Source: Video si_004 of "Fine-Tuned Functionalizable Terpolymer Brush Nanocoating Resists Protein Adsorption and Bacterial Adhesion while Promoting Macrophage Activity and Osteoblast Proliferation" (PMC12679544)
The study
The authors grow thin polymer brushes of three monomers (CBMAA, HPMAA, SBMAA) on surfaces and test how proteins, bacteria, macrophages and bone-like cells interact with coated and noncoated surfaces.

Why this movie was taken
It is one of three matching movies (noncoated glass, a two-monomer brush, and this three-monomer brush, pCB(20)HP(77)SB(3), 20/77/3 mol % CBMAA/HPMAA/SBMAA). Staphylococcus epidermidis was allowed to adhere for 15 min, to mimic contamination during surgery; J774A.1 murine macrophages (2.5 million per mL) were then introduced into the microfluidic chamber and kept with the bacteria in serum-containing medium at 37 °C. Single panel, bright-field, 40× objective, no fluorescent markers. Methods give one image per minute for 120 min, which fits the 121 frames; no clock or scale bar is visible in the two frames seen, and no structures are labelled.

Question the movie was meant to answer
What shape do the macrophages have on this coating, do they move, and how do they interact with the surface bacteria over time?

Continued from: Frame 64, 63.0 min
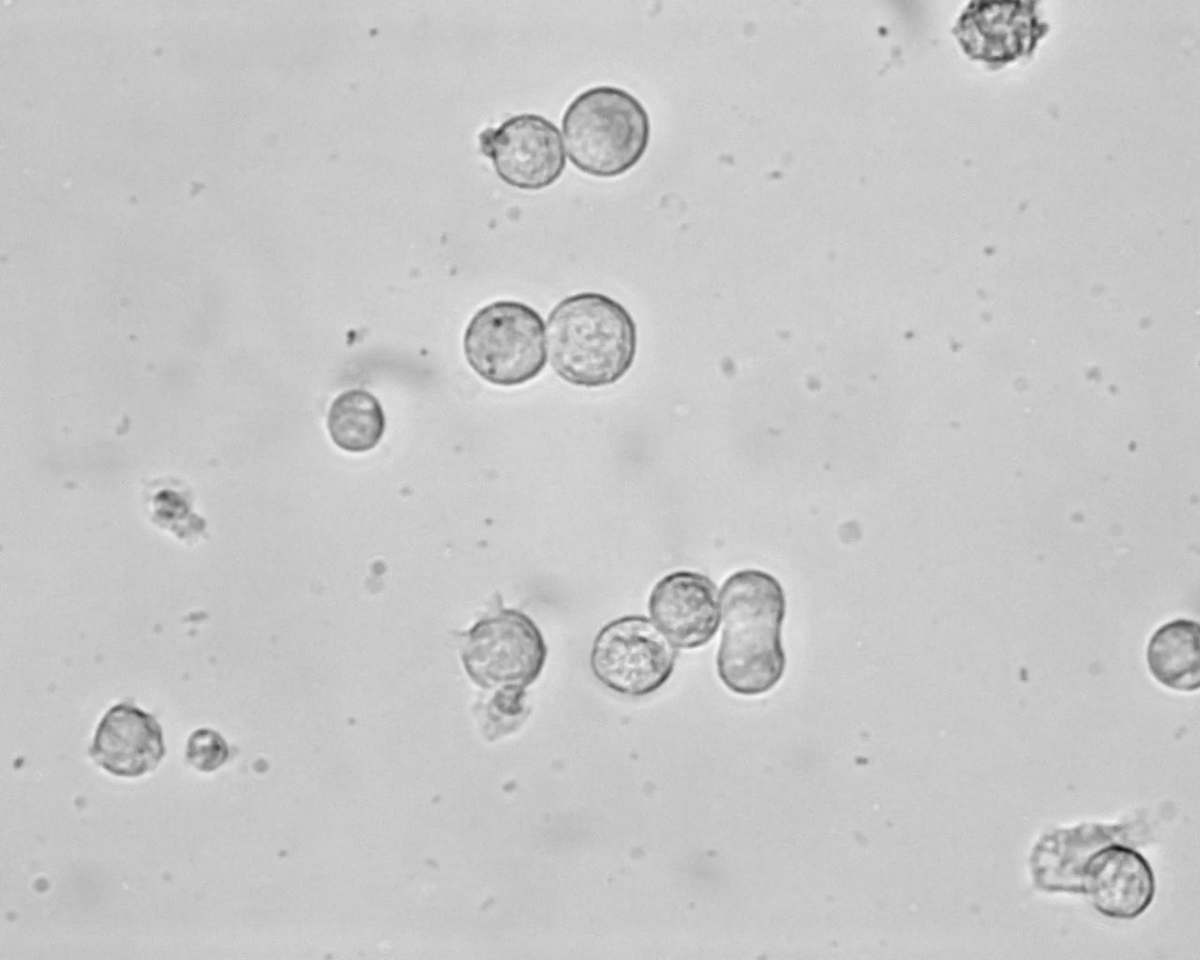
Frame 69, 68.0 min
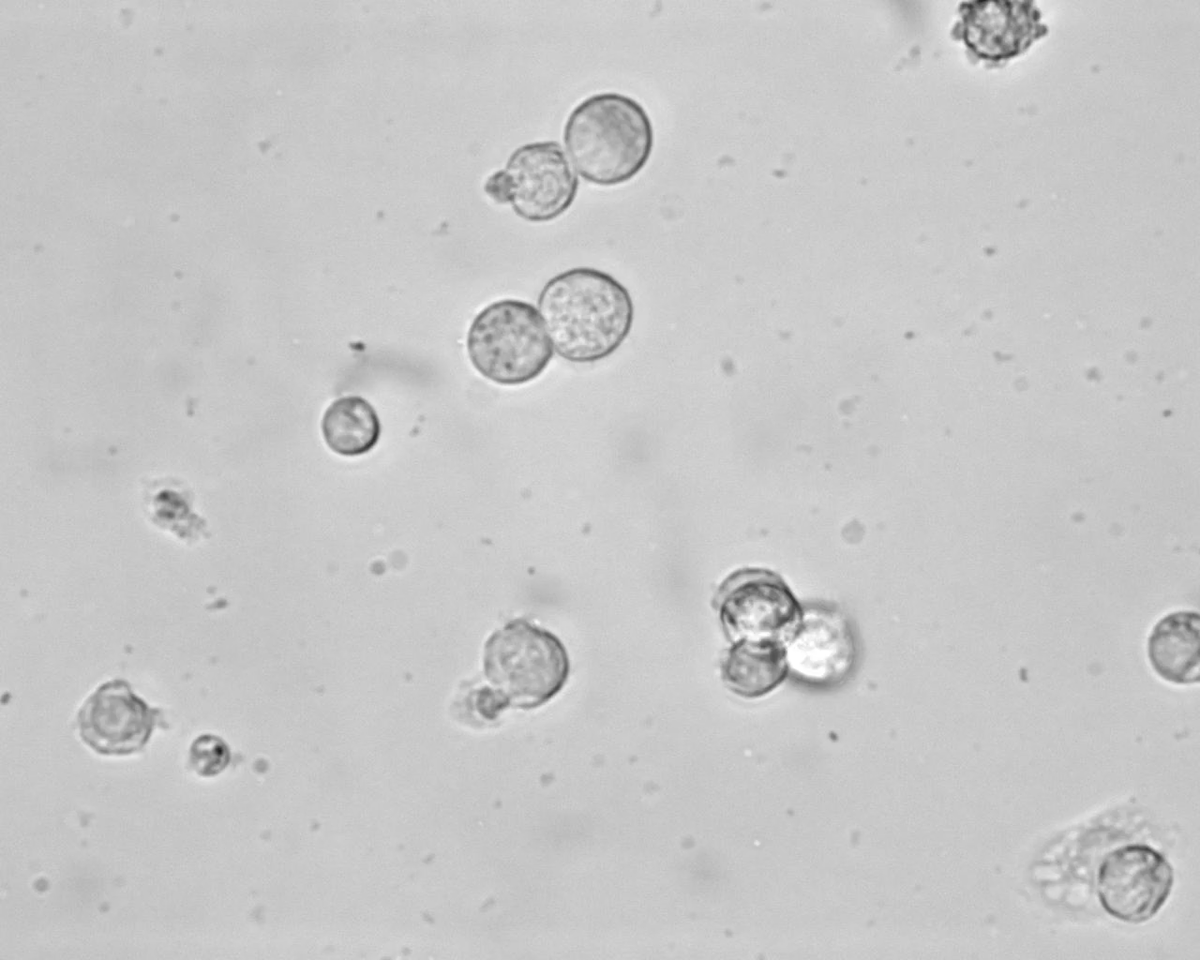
The dividing macrophage continues into cytokinesis while its neighbours roll over it, showing how little the brush holds them. Its waist narrows through 66 min, and by 68 min the lower half looks like a rounded daughter. This fits a contracting actomyosin ring, but the overlying cells hide whether the bridge has been cut. The trio's far-end cell brightens out of focus from 65 min, passes over the group by 67 min and emerges on the other side by 68 min, more than two diameters from its start. It must have lifted off the surface while still held by the group; cell-cell adhesion probably supplied the pivot, with flow or cortical pushing supplying the force.

The spread macrophage reopens its thin, lacy sheet by 65 min and is broadest at about 66–67 min. Retraction followed by re-extension needs a working cytoskeleton, so this cell is probably alive, and the brush does not prevent spreading everywhere. The remnant-bearing macrophage's spikes retract by 64–65 min, while the far-left cell rounds, then projects a small point by 68 min. No bacterial uptake is visible.

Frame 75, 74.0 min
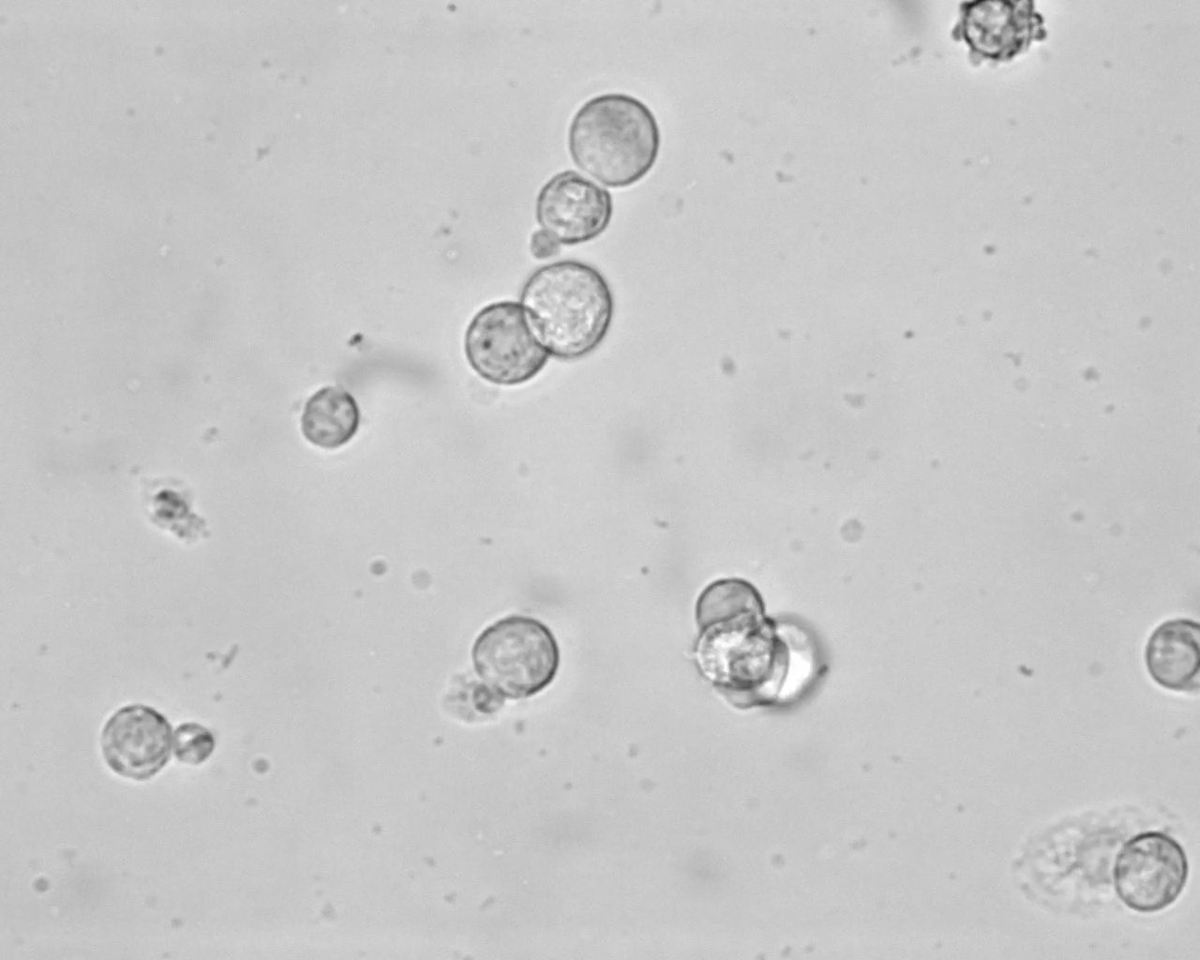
The dividing macrophage has probably formed two daughters, and the group now reads as four cells. As the cluster turns, the overlying neighbour swings aside by 71 min and exposes two separate bodies with a cleft between them, although a thin midbody could still join them. Their outlines are lobed at 70–72 min, which fits the cortical blebbing common in late cytokinesis; the upper one is smooth by 73–74 min. The bright, out-of-focus cell keeps swinging around the group while remaining attached, so it is still held by its neighbours rather than by the brush.

The spread macrophage narrows its sheet at 69–71 min, then broadens it around a rounded inner body by 72–74 min. The sheet stays in place while the cells of the dividing group swing by whole diameters, so this cell probably does hold the surface. Its repeated gathering and re-spreading fits lamellar retraction and extension without net crawling.

The far-left macrophage loses its points and closes on the small granular body, touching it by 74 min without a cup. No bacterial uptake is visible.

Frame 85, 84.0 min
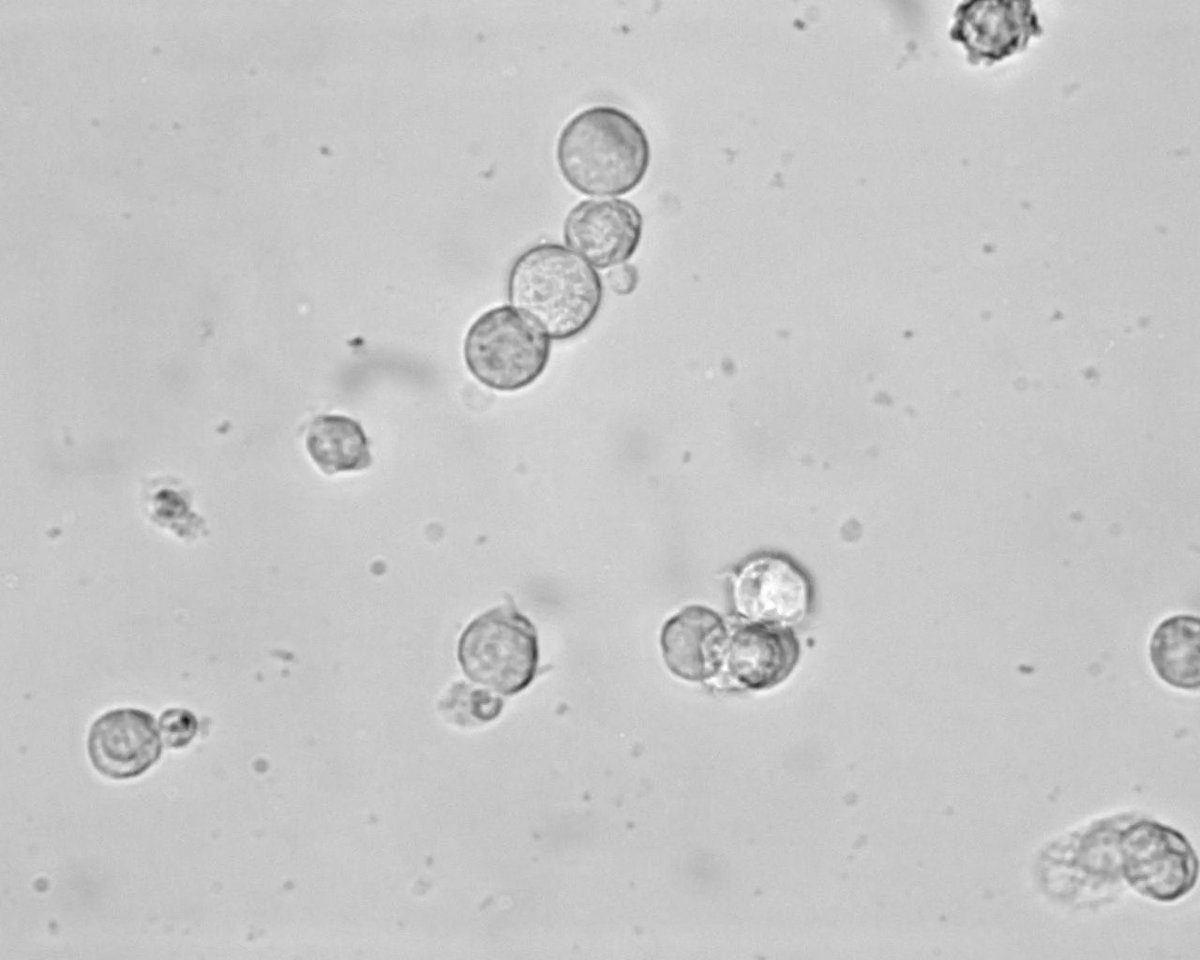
The macrophages keep aggregating instead of gripping the brush, and two loose pairs have joined into one chain of four. The satellite-bearing cell closes on the larger granular cell, with its satellite bridging the gap at 76 min. By 77 min the satellite lies to the side and the two cells touch, then remain together to 84 min. Drift probably brought them close, and adhesion then held them.

In the dividing cell's cluster, two similar-sized round bodies stand clear at 77 min, strengthening the case for completed cleavage; final abscission remains unseen. The bright cell swings from one side of them to the other and back without detaching.

The spread macrophage gathers its sheet at 77–78 min, reopens it by 79 min and partly gathers it again by 84 min, holding its place throughout. This reversible cycling is what a living cell with a ruffling, partly anchored lamella would do.

The remnant-bearing macrophage raises a point by 80 min and short spikes at 84 min, while the uppermost cell stays ragged. No bacterial uptake is visible.

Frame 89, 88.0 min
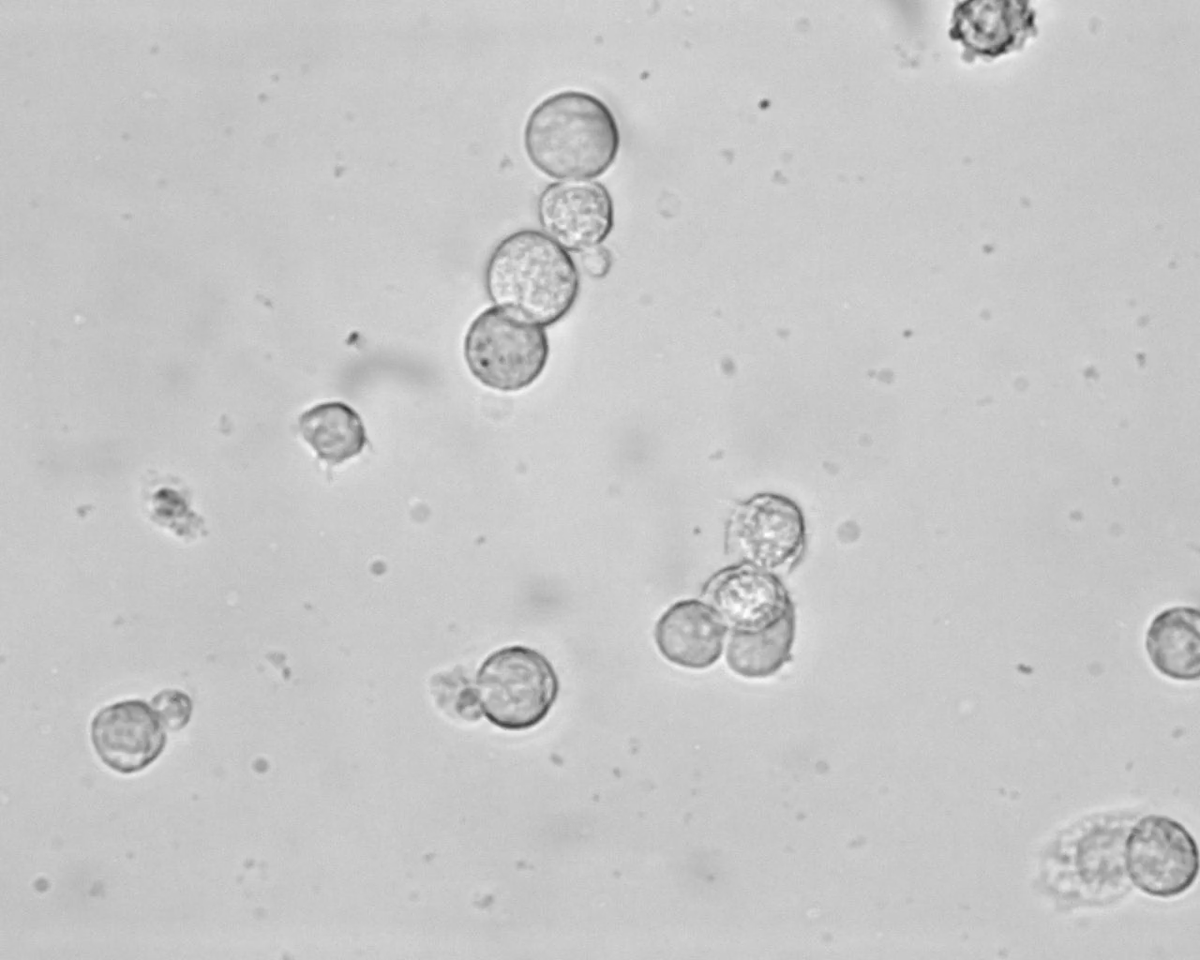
The macrophage cluster unfolds and gives the clearest view yet of the division's outcome. From 85 min two smooth, similar-sized bodies lie side by side, with a narrow gap visible between them and a granular neighbour straddling them both. Each is about 15 µm across, against about 21 µm for the cell before it divided, close to what splitting its volume in two would give. This strengthens the case for two daughters, though the neighbour could still hide a thin midbody. The formerly bright cell settles closer to focus while remaining attached, its outer edge bearing fine projections, probably actin-rich folds or microspikes. By 88 min one daughter looks elongated beneath its neighbour, but shows no lamella.

The remnant-bearing macrophage loses its spikes by 85–86 min, keeps a folded rim briefly, then rounds up as the remnant swings around its margin, mostly after 87 min. Its protrusions again fail to become traction.

The spread macrophage reopens its sheet by 86 min with a scalloped edge around a rounded body, probably ruffling, and stays where it was. The chain of four bends but holds together. No bacterial uptake is visible.

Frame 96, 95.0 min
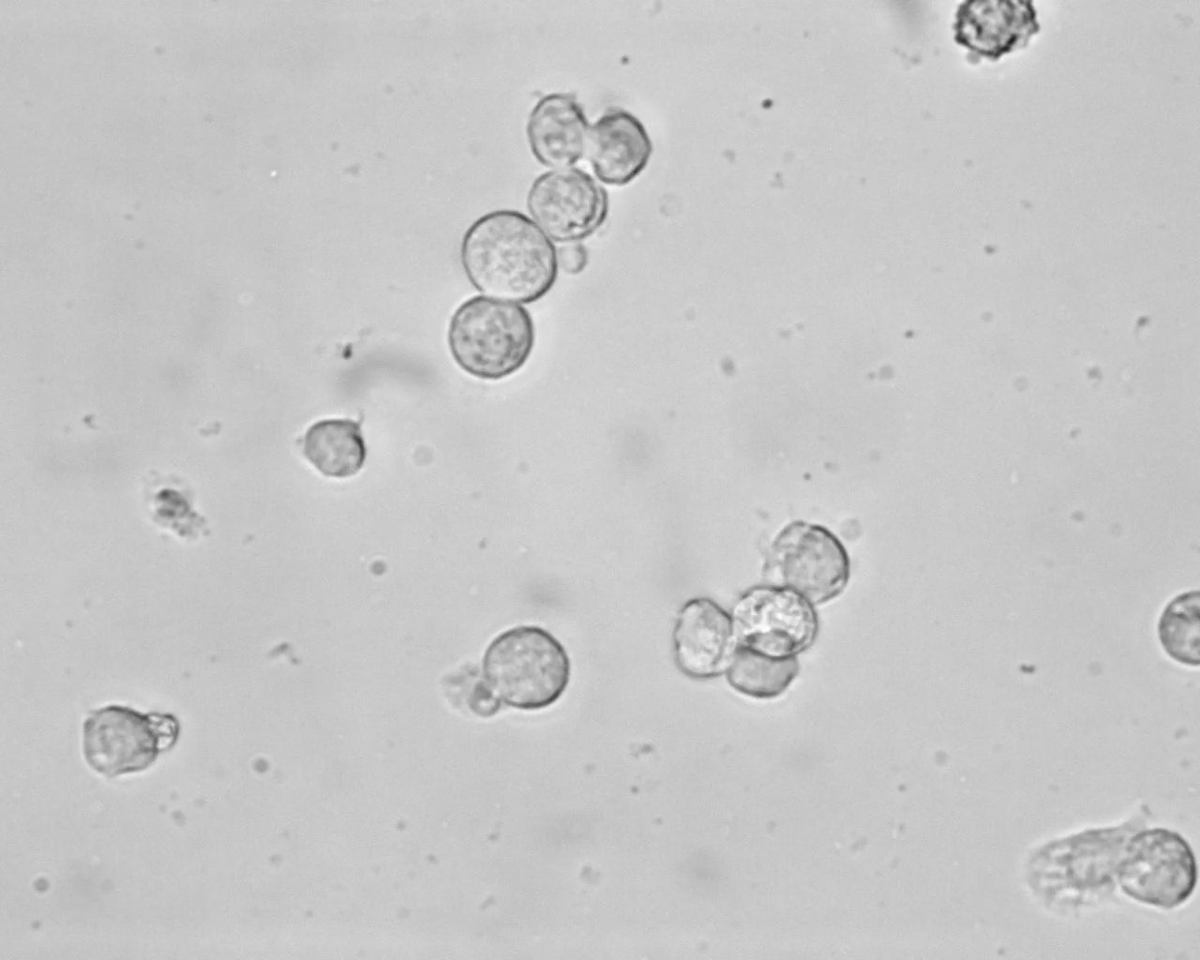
A second macrophage is dividing: the smooth end cell of the chain of four, beside the satellite-bearing cell. It is a large sphere until 89 min, widens slightly by 90 min, has a clear furrow at 92 min, and by 94–95 min is two smaller, similar-sized bodies joined at a narrow waist. This speed and symmetry fit anaphase followed by an actomyosin ring, although chromosomes are not visible and abscission cannot be judged. Both daughters develop angular outlines but no lamella. Mitotic cells in other work bind matrix only transiently and strengthen adhesion to neighbours (HeLa cells, PMC10104879), so a surface that gives little grip need not stop division; this brush is not broadly toxic, merely poorly adhesive.

In the earlier division's cluster, the outer neighbour swings by about 80° until 90 min, then partly back, while the two presumed daughters stay on either side of the granular cell; one becomes oval by 95 min. The remnant-bearing macrophage shows a corner at 92 min that is gone by 93 min. The spread macrophage narrows at 91 min, fans out at 92–93 min and contracts into a smoother, elongated body by 94–95 min, still cycling its lamella in place. No bacterial uptake is visible.

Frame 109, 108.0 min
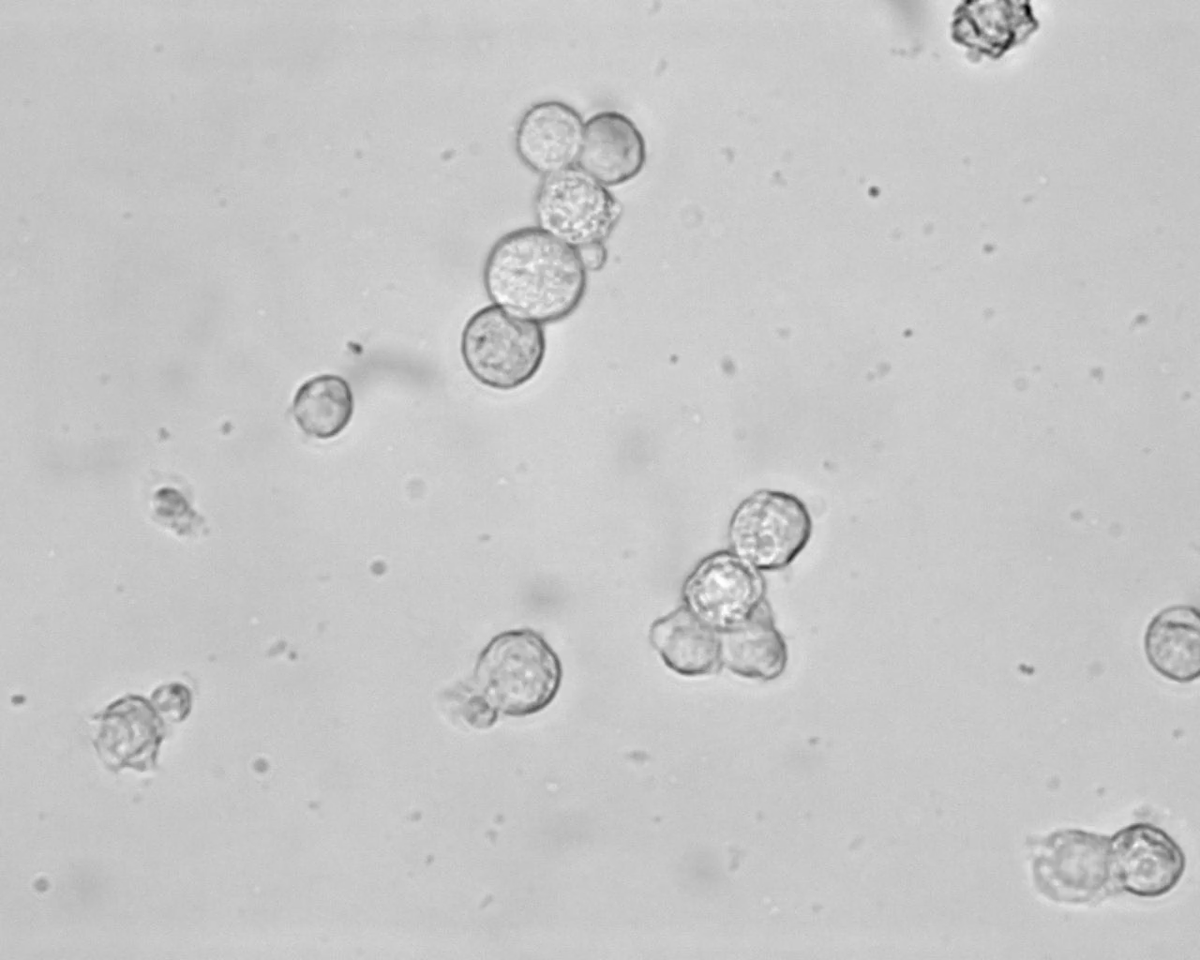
The second division's daughters recover as separate round macrophages, so proliferation on this brush gives more cells without firmer attachment. They are still angular at 95–97 min, but by 102 min both are smooth and pressed together, and they stay in contact through 108 min. This fits cortical relaxation after cytokinesis, though a midbody could remain hidden. The chain holds, while its satellite-bearing cell develops a frilled outer edge from about 102 min.

The far-left macrophage makes the nearest attempt at engulfment on its attached granular body. At 99–101 min its margin reaches round the body on both sides, a candidate efferocytic cup, although a body rolling onto the cell could look alike. At 102 min a thin flap remains beneath the body, and from 103 min the body lies outside again. The cell gains several points and folds by 108 min.

In the earlier division's cluster, the granular cell rolls over one presumed daughter by 99 min, then back. By 106–108 min both daughters show beneath it, one with a blunt outward projection but no clear lamella. The spread macrophage stays thin to about 103 min, firms into an elongated, smoother-edged body at 104–107 min and draws in around a rounded, cell-sized body by 108 min. No bacterial uptake is visible.

